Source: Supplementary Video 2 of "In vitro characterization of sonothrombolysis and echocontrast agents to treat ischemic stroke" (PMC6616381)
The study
The authors test, in a flow system, whether ultrasound combined with gas-containing agents (Definity microbubbles, or liposomes carrying gas and the clot-dissolving drug rt-PA) changes the breakdown of human blood clots.

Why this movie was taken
It is a representative view of one clot during treatment. The clot was made from human venous whole blood, retracted for at least 3 days, and is held on a silk suture (about 64 µm wide) inside a transparent glass capillary, seen in longitudinal section. Human plasma flows past at about 0.3 cm/s (arrow, upward). It is exposed to intermittent 220-kHz ultrasound (50 s on, 30 s off; 0.44 MPa peak-to-peak) with Definity; the text does not say whether rt-PA is also present, nor when in the clip ultrasound is on. Inverted microscope, greyscale, no fluorescent label; camera rate 2.33 frames per second, printed clock 1 to 160 s of a 30 min treatment. Scale bar 150 µm.

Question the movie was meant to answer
What can be seen in the clot and in the fluid around it during exposure, including whether any bubbles are visible and of what size?

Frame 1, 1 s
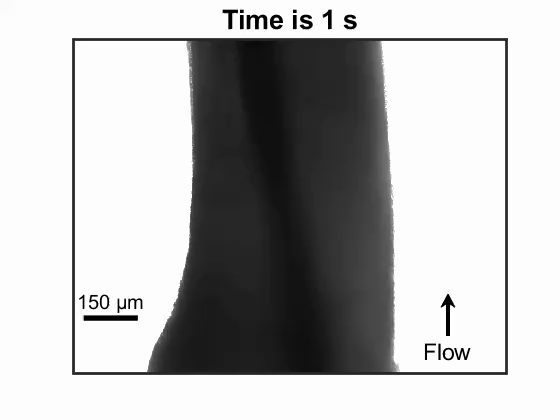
The clot is a fibrin mesh packed with red cells, whose haemoglobin absorbs the transmitted light and makes the clot dark against clear plasma. In such clots, platelets pull on the fibrin through their actomyosin, expelling serum and pressing the red cells together. Three days of retraction should therefore have left a dense, poorly permeable body that resists lysis. Plasma brings plasminogen to its surface. If rt-PA is present, which is not stated, it would convert fibrin-bound plasminogen to plasmin, which cuts the fibrin and frees red cells from the margin inward. The experiment asks whether Definity bubbles driven by ultrasound speed this up, probably by stirring fluid at the surface and pushing enzyme into the mesh.

At 1 s the clot is intact: both margins are continuous, and it is about 530 µm wide, broadening to nearly 700 µm at its upstream end. The darker oblique band inside is most likely the suture, blurred beyond its 64 µm by the overlying clot. The paler right flank probably holds a thinner layer of red cells. No bubbles or shed cells are visible in the plasma, but free Definity bubbles, typically a few micrometres across, could be lost in this saturated background, so their absence is not shown.

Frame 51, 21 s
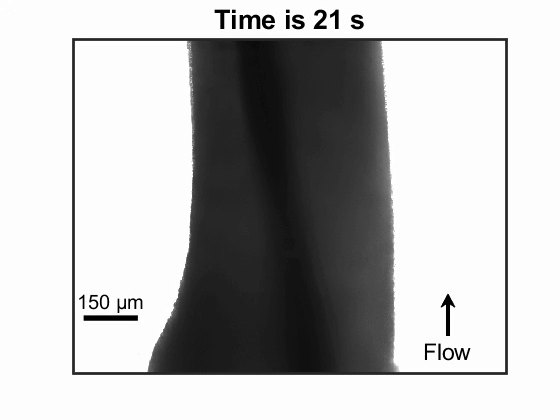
The clot holds together over these 20 s. Both margins, the upstream bulge and the suture's path through it keep their positions to within a few micrometres, so the fibrin has not let go of any visible layer of red cells, and plasma drag is not deforming or peeling the clot. The slight changes of shading inside the clot are no larger than compression noise and do not show red cells being lost.

This is expected even if rt-PA is present: plasmin must form on the fibrin and cut many strands before cells come free, and in other clot-lysis work margin retreat usually takes minutes. The stillness therefore says little about whether ultrasound is on or the treatment works.

No bubble is resolved in the plasma or on the surface. At 0.3 cm/s, plasma crosses this field in about 0.3 s, less than the 0.43 s between frames, so free bubbles or single shed cells could pass unrecorded.

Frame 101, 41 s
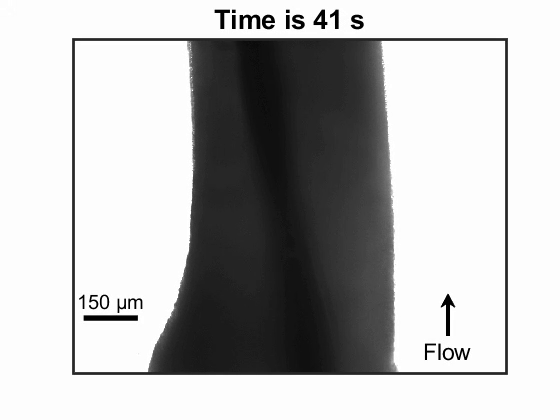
The clot is still intact at 41 s. Its margins, upstream bulge and internal suture stay in place to within a few micrometres, with no progressive paling that would show loss of haemoglobin-rich red cells. The fibrin and the packed cells therefore still bear the plasma drag without visible peeling or erosion.

The stillness now says a little more than before. Ultrasound pauses last only 30 s, so if the stated cycle ran throughout the clip, at least 10 of these 40 s must have been insonified. That exposure did not visibly tear the clot, which argues against rapid mechanical break-up. It leaves open slow plasmin cutting of fibrin, if rt-PA is present, or stirring on a scale too small to see here.

No large bubble lingers in the plasma or against the margins in the sampled moments. Micrometre-sized Definity bubbles could still be passing unseen, and so could brief bubble activity between exposures.

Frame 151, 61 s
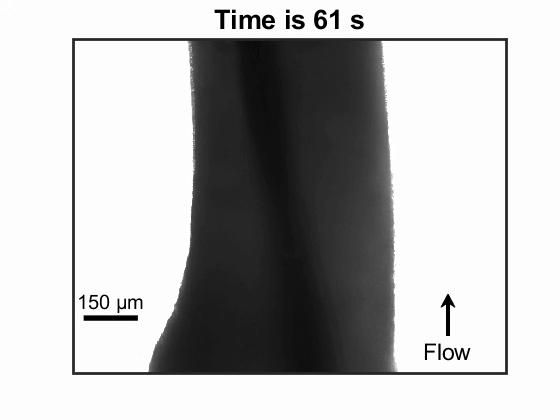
The clot is still intact at 61 s. Both margins, the upstream bulge and the suture's path hold to within about 2–3 µm of where they began, less than half a red-cell diameter (7–8 µm). The fibrin has therefore not visibly released even a single continuous layer of cells, and the clot's interior shows no lasting paling. Only a small flare at the upstream right corner draws in, by about 4 µm.

What has begun is a very slow movement. Both margins creep the same way by about 1 µm in these 20 s while the suture stays put, and the paler right flank starts to darken by a few per cent. The clot is probably beginning to roll slightly around its suture, which turns a thicker layer of red cells into the light path.

The minute now covered is longer than one 50 s exposure. If the stated cycle ran throughout, it must include at least 30 s of ultrasound, at least 10 s of pause and a switch between them. The creep is smooth, with no jump that marks a switch, so any acoustic push on this retracted, suture-held mass is probably weak. Plasmin could be cutting fibrin if rt-PA is present, without yet freeing enough cells to move the margin.

No large bubble is seen lodged at the surface or in the plasma, which does not exclude small or fast-moving ones.

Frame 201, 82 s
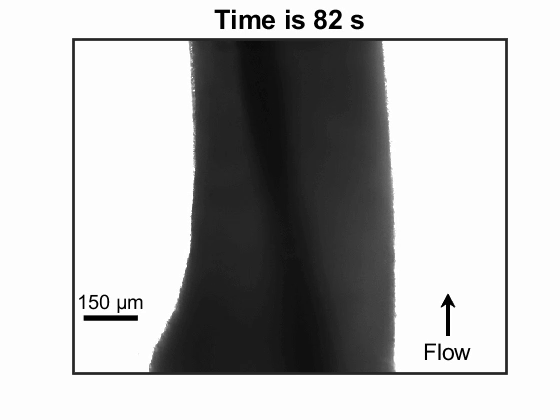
The clot's surface is starting to loosen at the upstream bulge, although its core and outline still hold at 82 s. From about 72 s the bulge's left margin begins to shimmer: small bumps one red cell or less in size change from one frame to the next, where the same edge had been still for over a minute. By 82 s this agitation is several times to tenfold its earlier level at the bulge and only beginning along the straighter left margin downstream. Surface red cells, or small clumps of them, are probably becoming free to move as the fibrin tying them down gives way.

Little material has gone yet. The bulge has drawn in by only about 2 µm since 61 s, no more than the straight margin, and the right margin lies about 2 µm further out, so this part is a slow shift or roll of the whole clot. The continued darkening of the paler right flank, while the suture and left core keep their density, fits a roll too.

The record now spans one 80 s cycle, so the clot has had about 50 s of ultrasound if the schedule ran throughout. The shimmer builds over roughly ten seconds rather than switching on, which suits progressive weakening of fibrin, by plasmin if rt-PA is present or by repeated stirring, better than an instant acoustic push. No bubble is resolved, with the same limits for small or fast ones.

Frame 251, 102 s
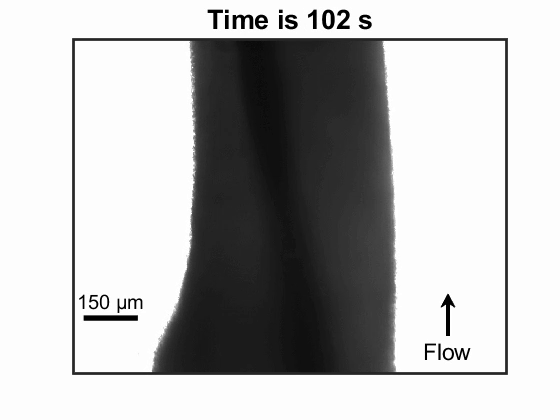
The clot is now loosening along its whole left surface while its core holds. The shimmer that began at the bulge spreads to the straighter margin downstream, where it passes half its final strength at about 89 s, roughly 10 s after the bulge, and is close to a plateau by 102 s. The edge there turns coarse and grainy, and grains of a few micrometres appear just off the margin, each seen in a single frame and gone in the next, 0.4 s later.

These grains are probably red cells or small clumps flicking in the flow on their last fibrin tethers, or leaving. Small bubbles at the surface could look the same, since neither shape nor contents are resolved.

The bulge now loses material: from about 86 s it draws in faster than the rest of the clot, by 5–8 µm in this interval, about one red-cell diameter. The straight left margin stays within about 1 µm, so surface loosening there comes before any visible loss. Plasmin could do this if rt-PA is present, and so could mechanical stirring by bubbles.

The right margin creeps 1–3 µm further out and the right flank keeps darkening, as a slow roll would produce. The suture and left core keep their density, so bulk lysis has not begun, and no bubble can be identified.

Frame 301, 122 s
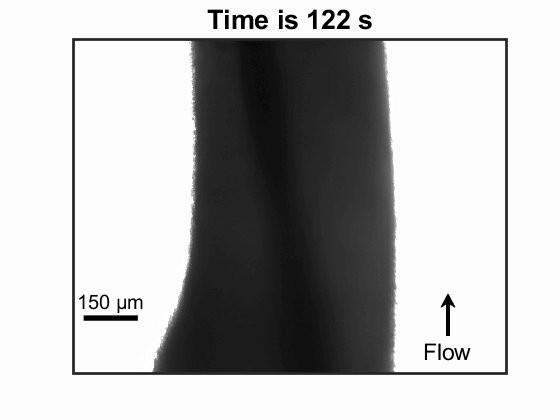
The clot is probably still losing its outermost cells where the upstream bulge meets oncoming plasma, while its core holds. The flank of the bulge draws in by roughly another 3–6 µm, less than one red-cell diameter. Its rounded shoulder becomes straighter, and small bumps on it change from frame to frame. Grains a few micrometres across keep appearing just off the margin and vanishing by the next frame, as expected if loosened red cells are flicked about or carried off.

The retreat is concentrated at the bulge: the straighter left margin moves in by only 1–2 µm although it shimmers as strongly, so loosening alone does not yet cost it cells. Local erosion is therefore more likely than a shift of the whole clot. A slow roll is going on as well, because the downstream right margin creeps another 1–3 µm out, and the right flank goes on darkening, by now to about a fifth below its starting brightness, without the suture moving.

Plasmin (if rt-PA is present), bubble-driven stirring or plasma drag on weakened fibrin could each free these cells; the frames cannot separate them. No distinct bubble is resolved, and the steady density of the suture region and left core argues against bulk lysis.

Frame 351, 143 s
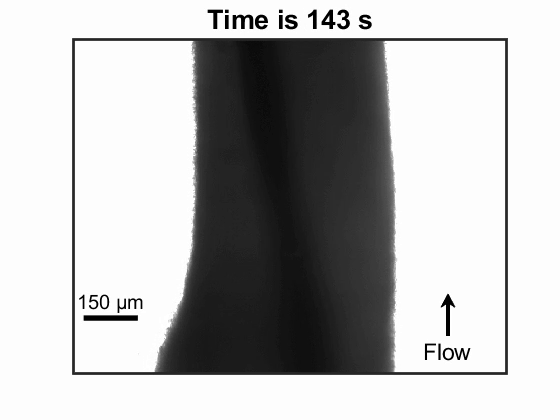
The clot is still shedding or loosening its outermost red cells on the left, and the loss now reaches the straighter margin while the core stays bound. The bulge draws in by about 4–7 µm and its outline becomes more uneven, with a sharper bend at its downstream shoulder and tufts that appear and reshape within a frame or two. The straighter left margin, which had shimmered for about 40 s with little retreat, moves in by 3–5 µm, less than one red-cell diameter.

This time the right margin and suture barely move, so the straight part of the clot really narrows, by about 4 µm. A roll no longer explains the change, and the darkening of the right flank is levelling off.

The surface agitation has gone on for about 70 s without a lull. If the stated schedule ran, that span must include a pause in the ultrasound, so the shimmer is not simply the clot being shaken while sound is on. It fits surface fibrin giving way strand by strand, by plasmin if rt-PA is present or after bubble-driven stirring, with flow moving the loosened cells.

Single-frame grains still appear within about 10 µm of the margin. The one faint speck in the plasma beside the bulge has kept the same place since early in the clip, despite the flow, so it is dirt on the glass or optics rather than a cell or bubble. No bubble can be identified or sized.

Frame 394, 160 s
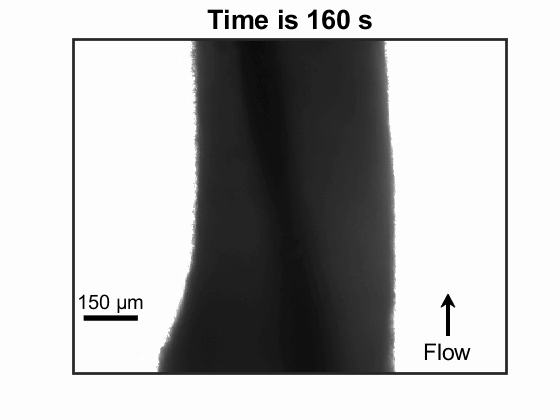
The clot is still losing its outer red cells on the left, fastest at the upstream bulge, while the fibrin holds its core together. The bulge draws in by roughly another 4 µm, about half a red-cell diameter, and its paler, grainy rim keeps reshaping. The bend where it joins the straighter margin smooths and re-forms, as expected if weakened fibrin gives way patch by patch.

Since 82 s the bulge has retreated by about 20 µm in all, two to three red-cell diameters. The straighter left margin moves in by another 1–3 µm with the right margin and suture still, so the straight part goes on narrowing slightly. The left core and the suture region keep their density and the right flank no longer darkens much, so this is surface erosion rather than bulk lysis.

The retreat is gradual, with no burst or lull that marks ultrasound switching, and the surface has shimmered without a break for longer than one full 80 s cycle. Similar clots in plasma alone change negligibly in width over 30 min in the same kind of set-up (PMC5435301), so flow alone is an unlikely cause. Plasmin, if rt-PA is present, and bubble-driven stirring remain inseparable here.

The one speck beside the bulge has not moved with the flow and is neither cell nor bubble. No bubble is identifiable, so none can be sized, though micrometre-scale bubbles could pass unseen.

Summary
The clot is a retracted fibrin mesh packed with red cells, whose haemoglobin makes it dark. Fibrin holds the cells against plasma drag. If rt-PA is present, which is not stated, plasmin would cut that fibrin and free cells from the margin inward; driven bubbles might assist by stirring. For the first 70 s the surface is still, apart from a slow creep of a few micrometres and a small flare at the upstream right corner that shrinks by roughly 10 µm by 82 s. From about 72 s the bulge's left surface begins to shimmer, and within 10–20 s the straighter left margin does too, with grains of a few micrometres appearing just off the edge for single frames. The bulge starts to retreat at about 86 s and by 160 s lies 23–27 µm inside its starting position, about three red-cell diameters. Further downstream, the left margin moves in and the right margin out by similar small amounts until about 120 s, which is mostly a slow roll; after that the right side stops, the left goes on, and the straight part narrows by about 5–7 µm. The left core and suture stay in place, with no bulk lysis or fragmentation.

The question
The movie answers this partly. The clot's change is visible: still at 1 and 41 s, loosening at the bulge by 82 s, with a shimmering, retreating left surface at 122 and 160 s. The surrounding plasma looks clear. No bubble can be identified, so none can be sized. A lingering bubble tens of micrometres across would have shown as a dark outline in some frame, and none does. Definity bubbles of a few micrometres are not excluded: each image pixel spans nearly 3 µm, the background is saturated, and at the mean flow speed plasma crosses the field between exposures. The single-frame grains at the margin could be red cells, clumps or small bubbles. One faint speck beside the bulge stays at the same place almost throughout, so it is dirt on the glass or optics. The cause of erosion remains unresolved, but similar clots in plasma alone barely change in 30 min (PMC5435301), so flow alone is unlikely.

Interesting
First, the left surface loosens and then erodes earliest and most at the upstream bulge, while the straight part follows later and less. Oncoming plasma may deliver more enzyme or shear there, or this fibrin may be less retracted. I am fairly sure of the pattern, not its cause. Reversing flow on matched clots and imaging labelled fibrin would test this.

Second, the surface becomes agitated before it retreats: by about 10–15 s at the bulge and about 40 s on the straight left margin. Red cells may come loose as individual fibrin strands fail, giving a lag before visible loss. The agitation then lasts longer than one full ultrasound cycle without a lull, so it is not simply shaking by the sound. Confidence is moderate, because the edge is only a few pixels deep and the schedule within the clip is not given. Labelled fibrin and red cells, with and without rt-PA and a plasmin inhibitor, would help.

Third, the paler right flank darkens by about a fifth to a quarter between about 45 and 135 s, and its bright edge narrows, while the right margin downstream creeps out by up to 10 µm. The clot is probably rolling around its suture; loss of a thin layer should instead have brightened the flank or drawn the margin in. More scattering from loosened cells could contribute. Confidence is moderate. Two-angle imaging with marker beads on the clot would separate these.

